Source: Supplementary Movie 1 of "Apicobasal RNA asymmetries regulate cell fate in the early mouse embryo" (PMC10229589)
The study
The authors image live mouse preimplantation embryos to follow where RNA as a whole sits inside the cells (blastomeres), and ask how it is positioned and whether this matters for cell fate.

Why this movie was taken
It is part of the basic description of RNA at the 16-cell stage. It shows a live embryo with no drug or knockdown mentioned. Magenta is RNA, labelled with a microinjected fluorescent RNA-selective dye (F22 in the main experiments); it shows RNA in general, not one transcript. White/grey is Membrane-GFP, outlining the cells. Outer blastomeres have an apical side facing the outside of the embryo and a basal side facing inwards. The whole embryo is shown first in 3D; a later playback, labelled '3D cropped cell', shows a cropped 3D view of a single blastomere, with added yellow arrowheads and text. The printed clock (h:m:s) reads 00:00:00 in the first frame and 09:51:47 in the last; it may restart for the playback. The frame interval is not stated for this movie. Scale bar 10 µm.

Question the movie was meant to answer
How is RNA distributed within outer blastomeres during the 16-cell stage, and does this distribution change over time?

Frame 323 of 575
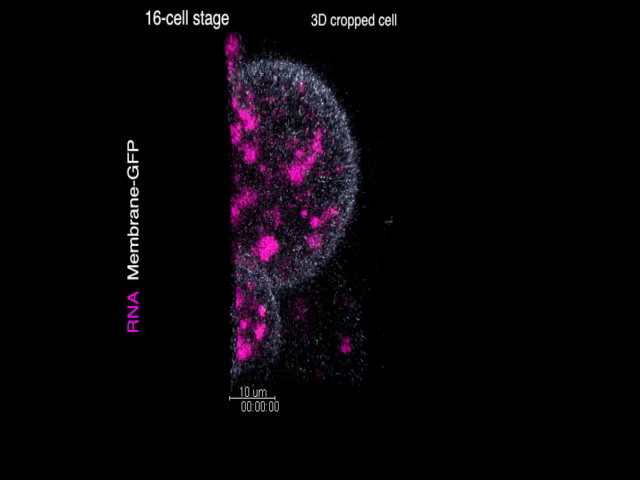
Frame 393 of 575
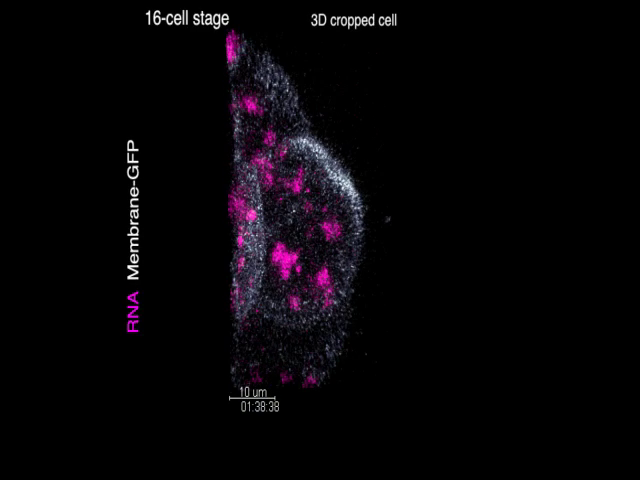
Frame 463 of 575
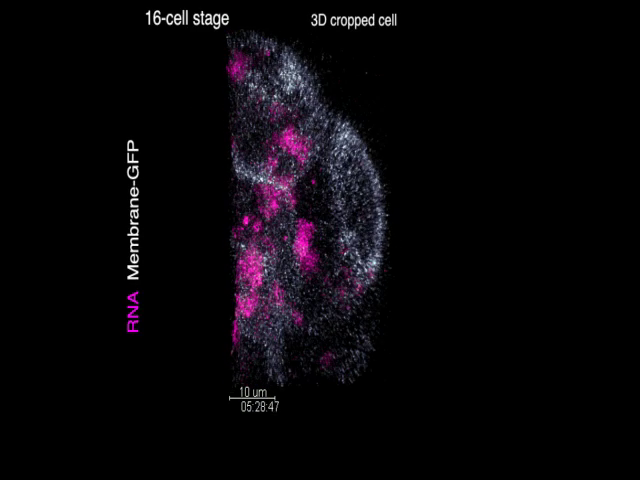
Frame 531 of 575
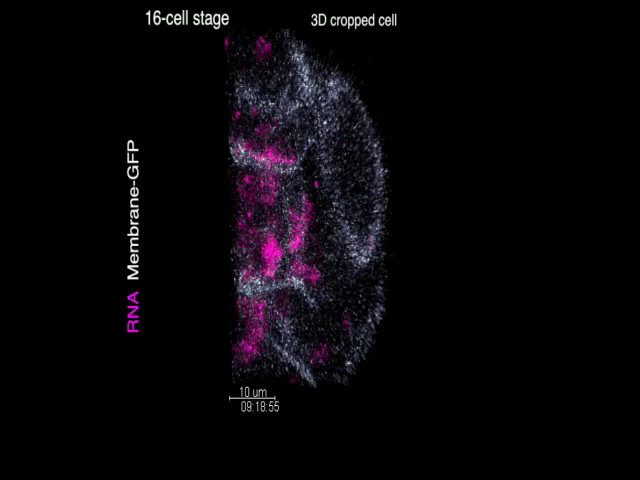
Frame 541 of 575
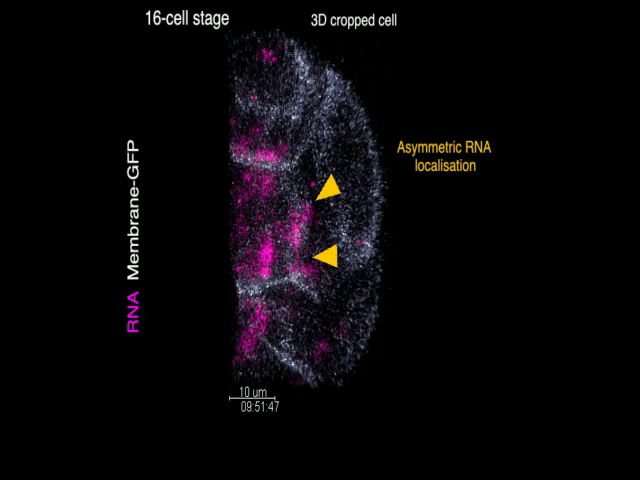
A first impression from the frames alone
RNA in an inner cell also collapses onto one cell-cell contact. Seen: at 3:50-5:28 the upper inner cell's RNA is a loose, partly ring-like mass near the transverse contact. At 7:57 RNA masses on both sides meet at that contact, and by 8:46-9:51 the upper mass is a flat plate lying along it, with a more diffuse pool below. Established: inner cells lack a contact-free apical domain and are usually treated as apolar. Inference: RNA may be drawn to, or held at, particular adhesion sites in inner cells too, so the cue could be contact-based rather than strictly apical-basal. The notes describe inner-cell RNA as broader and do not follow this flattening.

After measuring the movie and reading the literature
Flat RNA plate probably in an outer cell
In one cell of this movie RNA flattens against a single cell-to-cell contact, but that cell faced the outside of the embryo earlier on, so this is most likely the inward movement of RNA in outer cells that the paper already describes.

The test that would settle this finding, optical sections of the raw stack at 7-10 h, cannot be run on a rendered movie. What follows concerns one cell and one contact.

At the 16-cell stage, outer cells have a free apical face and move RNA inwards. The first reader proposed that an inner cell, with no free face, also collapses its RNA onto one contact. The question is which cell owns the flat RNA layer.

The flattening is visible. Mean distance of upper RNA from the transverse contact stays near 8 um until about 6:34, then falls to 3.0-3.4 um; the fraction within 4 um rises from about 0.2 to 0.75. A higher threshold agrees. The other side does not follow: the near fraction below peaks at 0.66 and returns to 0.26-0.28, about chance.

The cell above the contact was not inner when first seen. At 5 of 5 time points between frames 425 and 465, no membrane lies between the contact and a convex far rim 23-25 um away. The RNA layer later forms opposite that dome, as basal RNA would in an outer blastomere.

Two measurements go against me. From frame 519 a GFP band lies 12.6-14 um above the contact, and the space beyond looks enclosed. If that band is the cell's border, the cell may have been internalised, and relative to its height RNA moved only from about 0.34 to 0.25. A positive control favours the simpler reading: a plainly outer cell in Movie 9 has a basal plate and a band about halfway to its far rim in 3 of 3 frames, much like this cell. This is one control cell, so analogy, not proof. Rotation and clipping also limit the size of the shift.

The paper reports basal RNA in outer cells, established at about 6 h (n = 6), and inheritance of that pool by the inner daughter at division. Inner cells are described as dispersed but clustered, from four profiles and one time-lapse. The inner cell in Fig. 1c is patchy, so unevenness in single inner cells is not ruled out; this movie does not demonstrate it. The nearest outside paper I opened concerns particular junction mRNAs in C. elegans.

Verdict: a visible flattening, probably (about 70%) in an outer cell and thus the paper's own main result; an internalising cell remains possible (about 18%). No cause, contact-based or other, was tested here.

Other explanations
1. The cell starts outer and internalises, carrying a basal plate: about 18%. For: late band at 3 of 3 time points, apparent height down from about 23 to 13 um, enclosed-looking space; Supp. Fig. 1g calls one cell 'internalising'. Against: that cell's RNA is scattered, and a similar band occurs in Movie 9's outer cell.
2. Rotation, clipping or a change in which cell is in view makes most of the shift: about 8% as the whole cause, likely part of it. For: oblique contact; normalised shift is small if the band is the cell border. Against: gradual trend over six time points and at two thresholds.
3. A true inner cell draws RNA to an adhesion site: about 3%. Against: earlier free dome; no lasting massing below; inner profiles without a preferred axis, n = 4.
4. Bleaching alone: about 1%. RNA signal falls, but the trend survives a higher threshold.

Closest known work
PMC10229589 (source; passages and figures read): same dye, stage and basal RNA in outer cells. If the cell is outer, nothing new is left; if it is inner or internalising, only the one-sided plate in such a cell during interphase would be new. PMC8722394 (passages read): dlg-1 and a few other mRNAs at adherens junctions in C. elegans epithelia, dlg-1 by a translation-dependent route; single transcripts in polarised cells, not bulk RNA in blastomeres. PMC7177752, PMC11875308 (search abstracts only): RNAi machinery at epithelial adherens junctions. PMC2954319 (search abstract only): maternal Cdx2 mRNA in mouse embryos. The four searches returned no report of RNA collapsing onto one contact in inner blastomeres.

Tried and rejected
An automatic contact finder in a narrow column band was dropped for the main numbers: it missed upper RNA further right and used a wrong pixel scale. The whole-embryo pass could not be matched one-to-one to the crop. A frame-by-frame gallery did not settle whether the late band is an apical rim or a covering cell. Movie 5 was opened but its contacts are too poorly outlined to score. E-cadherin loss or isolated inner cells, needed for any contact-cue claim, are not in these movies.

